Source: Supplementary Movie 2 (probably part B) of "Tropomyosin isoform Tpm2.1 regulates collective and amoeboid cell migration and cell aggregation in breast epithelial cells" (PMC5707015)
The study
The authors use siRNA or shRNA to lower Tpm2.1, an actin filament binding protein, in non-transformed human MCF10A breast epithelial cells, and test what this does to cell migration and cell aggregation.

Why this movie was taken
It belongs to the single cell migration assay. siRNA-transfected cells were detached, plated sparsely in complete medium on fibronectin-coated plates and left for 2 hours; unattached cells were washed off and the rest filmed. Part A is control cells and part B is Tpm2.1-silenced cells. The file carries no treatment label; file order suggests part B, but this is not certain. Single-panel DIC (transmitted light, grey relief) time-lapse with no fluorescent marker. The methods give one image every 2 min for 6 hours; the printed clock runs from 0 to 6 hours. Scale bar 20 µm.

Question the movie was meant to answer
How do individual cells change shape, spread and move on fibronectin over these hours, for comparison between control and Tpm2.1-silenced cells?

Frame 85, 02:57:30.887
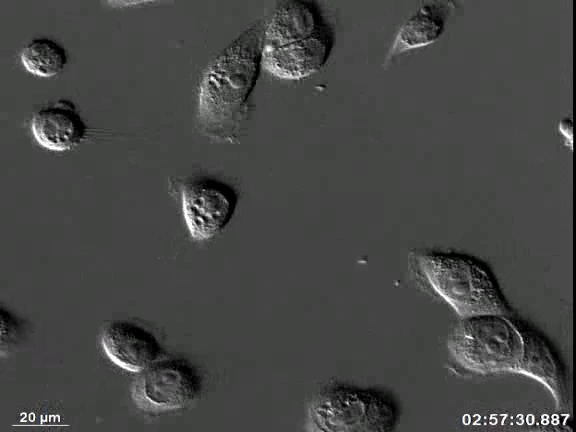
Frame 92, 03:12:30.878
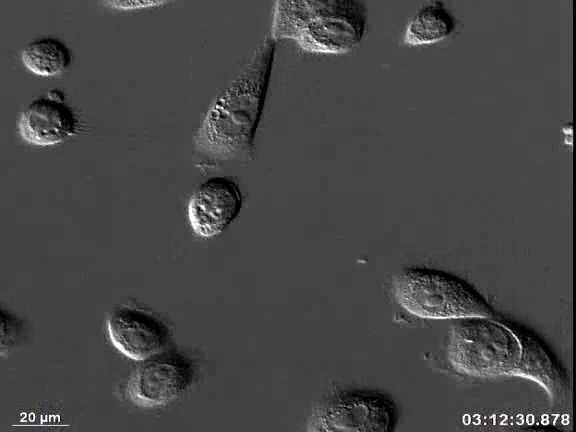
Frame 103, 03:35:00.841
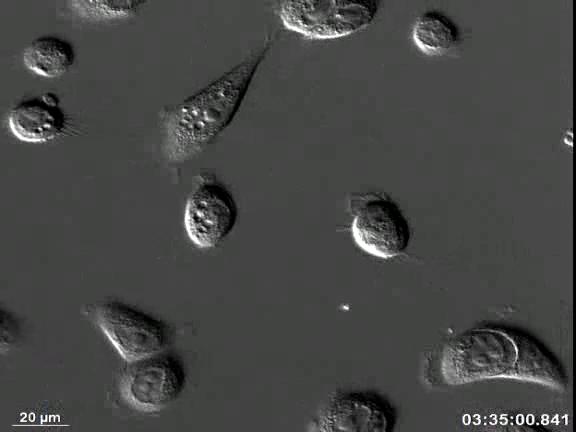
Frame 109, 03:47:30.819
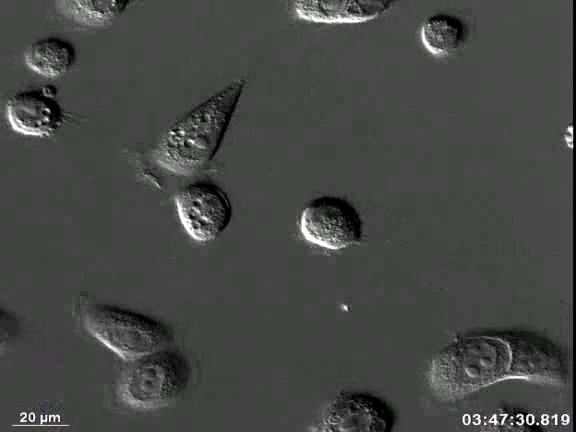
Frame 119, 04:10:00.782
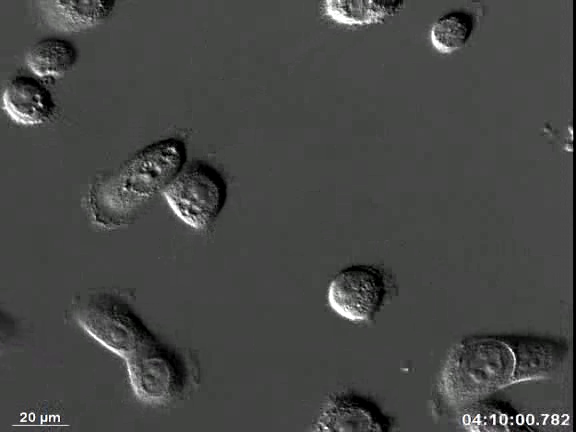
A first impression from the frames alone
Tail release coincides with a switch from spread, slow migration to compact, faster migration. Seen: while tethered the cell is long, flat and broad-fronted, advancing about 9-11 µm per 10-15 min. The tail detaches between about 3 h 20 and 3 h 22 min, and the body jumps and rounds. It then stays compact with a small fringe and moves at about 1.5 µm/min or more for over an hour. Inference: losing rear tension or the neighbour may reset adhesion and contractility into a different motility mode. The vacuolated cell also lost its tail but stayed elongated, so release alone is not sufficient.

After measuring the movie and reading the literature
Stretched cell lets go, rounds, crawls faster
When one breast epithelial cell's stretched tail came loose from beside a neighbouring group, the cell snapped into a compact shape and crawled about twice as fast, but it had also been compact before joining the group and later stretched, let go and rounded again while alone, so losing the neighbour is not needed for the change.

The event is real, in one cell. The upper cell of the right-hand group is stretched from the group's border for about an hour, its nucleus creeping at a median 0.79 µm/min. Between 3:20:00 and 3:22:30 the tail comes away, the body leaps about 9 µm and rounds, and for the next hour it crawls at a median 1.53 µm/min. Without duplicate frames, and over 12.5-min intervals, the difference holds (0.81 versus 1.39 µm/min). It runs in a loop: 89 µm of path for 6 µm of net travel. The nucleus was tracked before and the outline centroid after; a one-marker re-run was not done.

The meaning changes. The first reader saw a switch on losing a neighbour or rear tension. But the cell came into view already compact, and began to elongate before it visibly touched the group. An hour after separation, alone, it stretched again and slowed to 0.74 µm/min; its rear let go between frames 136 and 137, it leapt 9.3 µm, rounded, and moved at a median 1.58 µm/min, all by the same centroid measure. A neighbour is not needed. Stick-slip crawling, with rear detachment as the exit from the stretched state in 2 of 2 exits, fits best.

Several measurements pull the other way. Speed stayed near 1.0-1.3 µm/min for about ten minutes after each release; the third stretch was not slow (1.18 µm/min, 3 steps); one fast step preceded the second rounding; compact area sometimes overlapped the tethered range. Release did not give the lasting switch in 0 of 2 other cells: the vacuolated cell stayed elongated, though it sped up somewhat, and the s004 control cell rounded without speeding up (0.54 to 0.60 µm/min). Other cells show no consistent area-speed link. Cause is untested: the tethered cell was shrinking before its tail broke, so contractility could drive both, and DIC shows neither adhesions nor myosin.

The paper uses this cell as its example of fast Tpm2.1-silenced migration, white-circled in Fig 3C from 3:45, which settles the movie's identity. The passages read mention only larger spreading and faster motility.

Shape and speed shifting together with adhesion and myosin is known in keratocytes; tension-driven recoil or separation is known in hemocytes and neural crest. What is left is one more example, in one silenced cell: a new case of a known kind, of modest interest.

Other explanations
1) Loss of the neighbour resets motility (contact release, CIL-like). FOR: first release lies at the neighbour's border. AGAINST: same change after the neighbour-free release at 136-137; compact before contact; re-spread alone. About 10% as main cause. Whether the first tail held to the neighbour or to the plate cannot be told in DIC. 2) A cell-intrinsic rise in contractility both rounds the cell and breaks the tail. FOR: area already falls, 874 to 655 µm², over frames 79-95 before release (hand cut); fast movement begins at frame 136 before the second rounding. AGAINST: nothing decisive. About 15% as sole driver; may be part of the best account. 3) Mitosis: no division in the next 2.6 h; rejected. 4) Artefact (duplicates, compression, drift): duplicates removed; immobile cells read about 0.1-0.3 µm/min in the same movie; rejected. Nucleus-before versus centroid-after was NOT re-run with one marker; the later spread/compact comparison (0.74 versus 1.58) uses centroid throughout and agrees. 5) Release sufficient in general: not supported; vacuolated cell stayed elongated after losing its tail at about 103-111 (0.40, n=4, to 0.76 µm/min; poor template scores; it also sped up somewhat), and the s004 cell rounded without lasting speed-up.

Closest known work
Nearest opened: PMC3086868 (passages), fish keratocytes on graded adhesion: small and round at low adhesion, large at high adhesion; adhesion or myosin changes switch shape and migration regime. Same: shape and speed change together, attributable to adhesion/contractility. Differs: adhesion imposed; low-adhesion round cells are slower than intermediate ones; no tail-release trigger. What is left as new: one Tpm2.1-silenced MCF10A cell going through two such release-and-round events on constant fibronectin. PMC4398973 (opened, passages): hemocytes build contact tension and recoil on separation, 2-3 times faster than free retractions. Differs: neighbour required; seconds to minutes. PMC5988567 (opened, passages): neural crest; 70% separate within 3 min of junction ablation. Differs: passages read show no lasting compact state. Abstracts only, not opened: PMC4328143 (stochastic switch to fast amoeboid motility), PMC4072770 (MCF10A amoeboid-like protrusions on Arp2/3 inhibition), PMC10881163 (fibroblasts' abrupt retraction of a narrow trailing edge). Established knowledge, not checked here: stick-slip rear release and retraction-induced protrusion in fibroblasts.

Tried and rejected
Area-speed correlation over tracked cells in both single-cell movies: no consistent relation (most near 0; three tracks significantly negative: this cell -0.27, an almost immobile main-movie cell -0.57, one s004 cell -0.34). Automatic segmentation fails where the cell touches the group; nucleus template tracking was used, with hand-read positions as a rough check that gave similar speeds. Drift, duplicates and mitosis rejected. The field change at frame 168 lies outside the claim window. Contact-triggered spreading dropped: the cell was pointed at frame 36, before visible contact. Not run: one-marker tracking across the first release.

